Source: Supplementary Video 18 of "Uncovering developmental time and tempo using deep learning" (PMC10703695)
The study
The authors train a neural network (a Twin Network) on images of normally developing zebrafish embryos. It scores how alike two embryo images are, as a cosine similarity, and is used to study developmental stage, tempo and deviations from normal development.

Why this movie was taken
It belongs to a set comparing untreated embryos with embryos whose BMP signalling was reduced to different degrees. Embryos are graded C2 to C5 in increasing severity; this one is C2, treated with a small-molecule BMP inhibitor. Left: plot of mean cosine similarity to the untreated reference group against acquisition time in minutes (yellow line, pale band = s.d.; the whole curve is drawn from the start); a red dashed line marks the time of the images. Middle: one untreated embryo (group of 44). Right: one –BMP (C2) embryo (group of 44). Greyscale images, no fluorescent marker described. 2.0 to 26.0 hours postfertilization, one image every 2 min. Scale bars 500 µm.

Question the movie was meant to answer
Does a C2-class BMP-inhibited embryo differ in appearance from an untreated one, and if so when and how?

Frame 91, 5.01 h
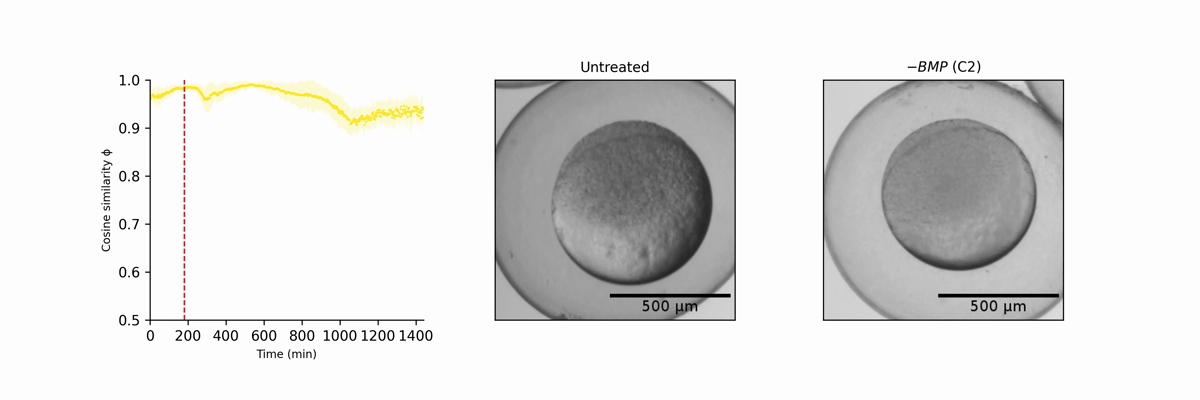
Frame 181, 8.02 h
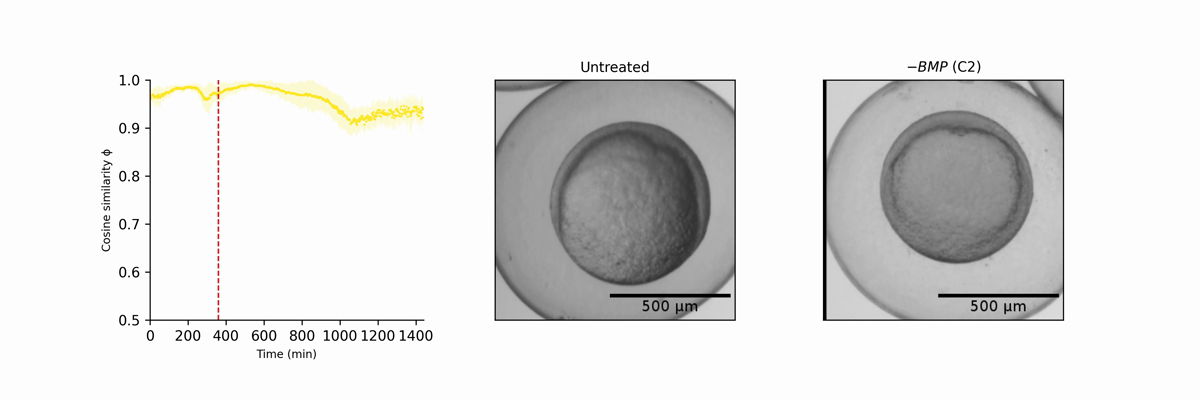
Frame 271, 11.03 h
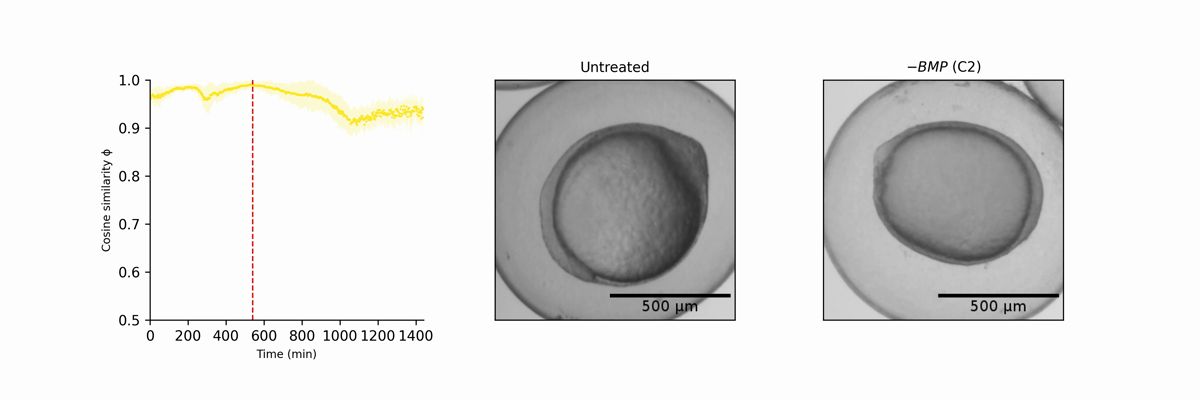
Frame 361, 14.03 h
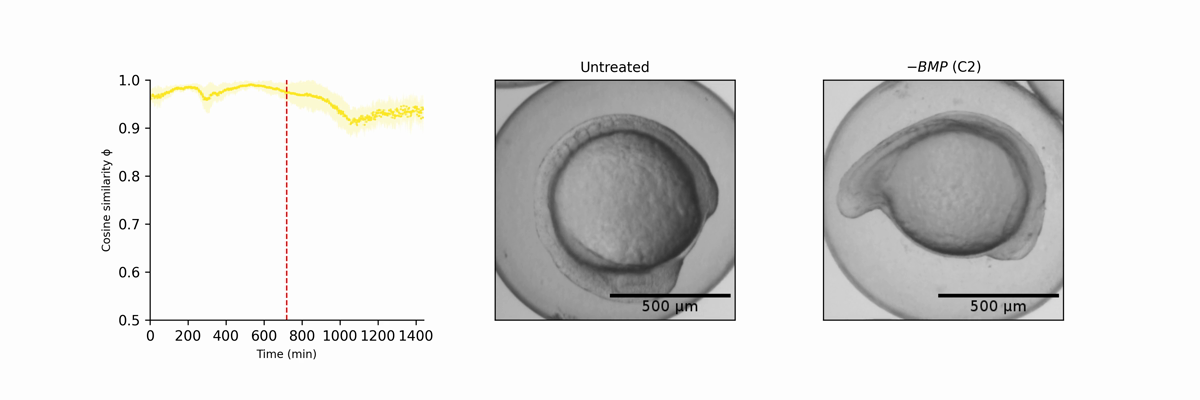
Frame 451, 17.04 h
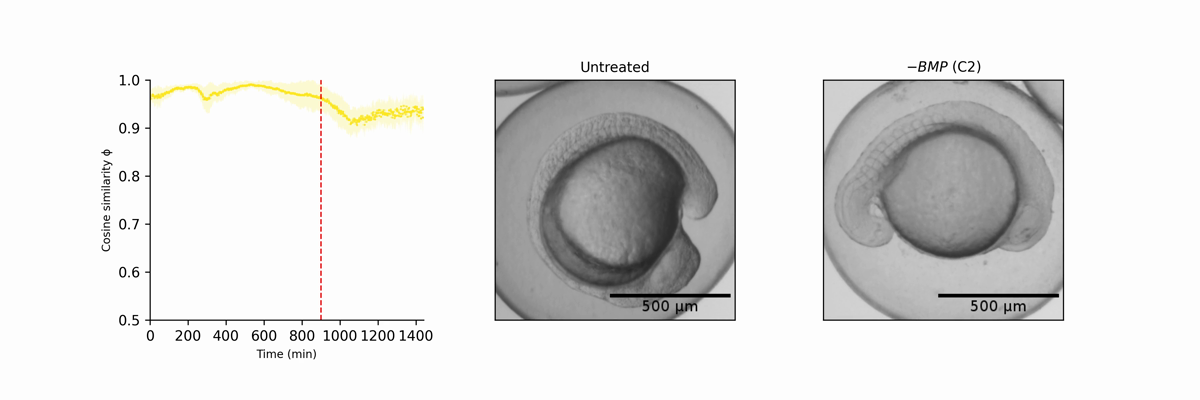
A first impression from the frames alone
The embryo is plainly misshapen at about 12 h while the group similarity score is still near its maximum. Seen: the C2 embryo becomes egg-shaped (notes: about 1.5 times as long as wide just before 12 h) and has a projecting tail by 13–14 h. The group mean is still about 0.98–0.99 near 12 h and falls only later. Known: an oval outline at the start of segmentation is usually described for stronger dorsalization, whereas the mildest classes are recognised later by ventral tail fin defects. Inference: either this embryo is an early, strong outlier within C2, or the network gives little weight to outline elongation and responds mainly to later features. Either reading affects how early a BMP defect could be called.

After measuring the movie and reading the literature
Early egg shape barely moves the similarity score
One fish embryo with mildly blocked BMP signalling is clearly egg-shaped by 11–12 hours while its group's computer similarity score is still near its peak, but egg shape at this age is a known effect of blocking BMP, and the group scores of more severely affected classes are still high then too.

What could not be tested comes first: the movie gives no score for the embryo shown, and shape cannot be measured in the other 43 C2 embryos. So an outlier and an insensitive score cannot be cleanly separated.

With too little BMP signalling an embryo makes too much dorsal tissue, and the round embryo turns egg-shaped around the end of gastrulation. The first reader saw this in a mildly affected (C2) embryo while its group score was near maximum. That is right. Its outline ratio rises from 1.01 at 10 h to 1.21 at 11 h and 1.54 at 12 h. None of 15 normal siblings exceeds 1.15 at 11–12.5 h. The C2 mean is 0.991 at 540 min and 0.986 at 620 min.

The other four BMP-inhibitor movies show that a high group score at this age is not peculiar to C2. All five group means peak at 0.991–0.992 at 540 min. At that time 3 of 5 shown embryos are already beyond the normal range; C3 and C4 are not. By 600 min 5 of 5 are, and at 620 min the means are still 0.981–0.986. The likely reason, not tested, is that training opposed images of different developmental steps and matched same-step or augmented images, so the score mainly encodes age.

Several results limit this. Severe groups become significant from about 600 min, so the lag behind shape is about an hour there. Groups C2 to C5 also dip significantly near 300 min, before any elongation, which the separate -BMP group does not; the score is not blind early. C2's late fall resembles that of untreated embryos, so it is no sign that the score responds to later C2 features. The C2 embryo elongates before the C3 and C4 examples and ends with a curled tail, which favours an outlier.

The shape is known. BMP-pathway inhibitors gave an elongated animal–vegetal axis at 11 hpf and C1–C5 grades at 24 hpf; MZsmad4a mutants are elongated by the end of gastrulation. The source plots the weak result: almost no significant C2 times, and detection accuracy near zero with up to 44 embryos, under a rule needing 30% of frames to differ. Its statement about about 30 embryos fits C3 only.

Left as new is a small lead: outline ratio at 11–12 h might flag C2 embryos singly. It rests on 1 of 1 C2 embryo and needs all 44 with their own scores, 44 untreated, and other pathways.

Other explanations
1) This embryo is an early or strong outlier in C2 and the mean hides it. For: it elongates as early as the -BMP embryo and earlier than the C3 and C4 embryos; it ends with a short curled tail, perhaps more than C2 (inference); the C2 group is nearly indistinguishable from controls. Against: high group means at 540–620 min also in C3–C5 and -BMP. Contributes: about 0.45; main cause: about 0.3. 2) View angle: an end-on egg looks round, which may explain the C3/C4 lag and weaken group effects. Not tested; cannot create AR 1.5. 3) Plot/time misalignment: axis ticks and final red line (1436 min) agree; rejected. 4) Segmentation error: rejected for C2 by inspection; real for some C4/C5 frames. 5) Normal tailbud-stage shape: 0 of 15 normal siblings exceed 1.15; rejected.

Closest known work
Nearest: PMC10001940 (opened): inhibitors acting on BMP signalling via BMP1/Chordin give an elongated animal–vegetal axis at 11 hpf in most treated embryos (for example 81%, n=36), with C1–C5 dorsalization at 24 hpf. Same: shape, age, later grading. Differs: scored by eye, no time course, C2 not separated at 11 hpf, no network score. PMC8569018 (opened): MZsmad4a mutants abnormally elongated by the end of gastrulation; strong genetic loss. PMC10250202 EmbryoNet (opened): EmbryoNet-Prime detects several pathway defects, BMP included, on average 2–3 h before annotators; severity bins C3/C4/C5, no C2. PMC3814294 (opened): dorsalization classes, no early shape measure found in the passages. Source PMC10703695 (opened). PMC4289190: abstract only. Left as new: only the AR time course set beside the score, in 5 embryos.

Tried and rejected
First segmentation leaked into the scale bar and was redone; C4, C5 and late -BMP contours remain partly clipped or merged with chorion, and C5 frame 301 failed. First curve digitisation used a wrong top crop (axis 1.0 is at row 80) and was redone. Ordering elongation onset by severity failed: C2 elongates before C3 and C4, with one embryo per class and unknown view angle. My first draft said all embryos are egg-shaped at the 540-min peak; the measurements give 3 of 5, so it was narrowed to 5 of 5 by 600 min. Two searches on dorsalized egg or football shapes gave nothing directly useful.

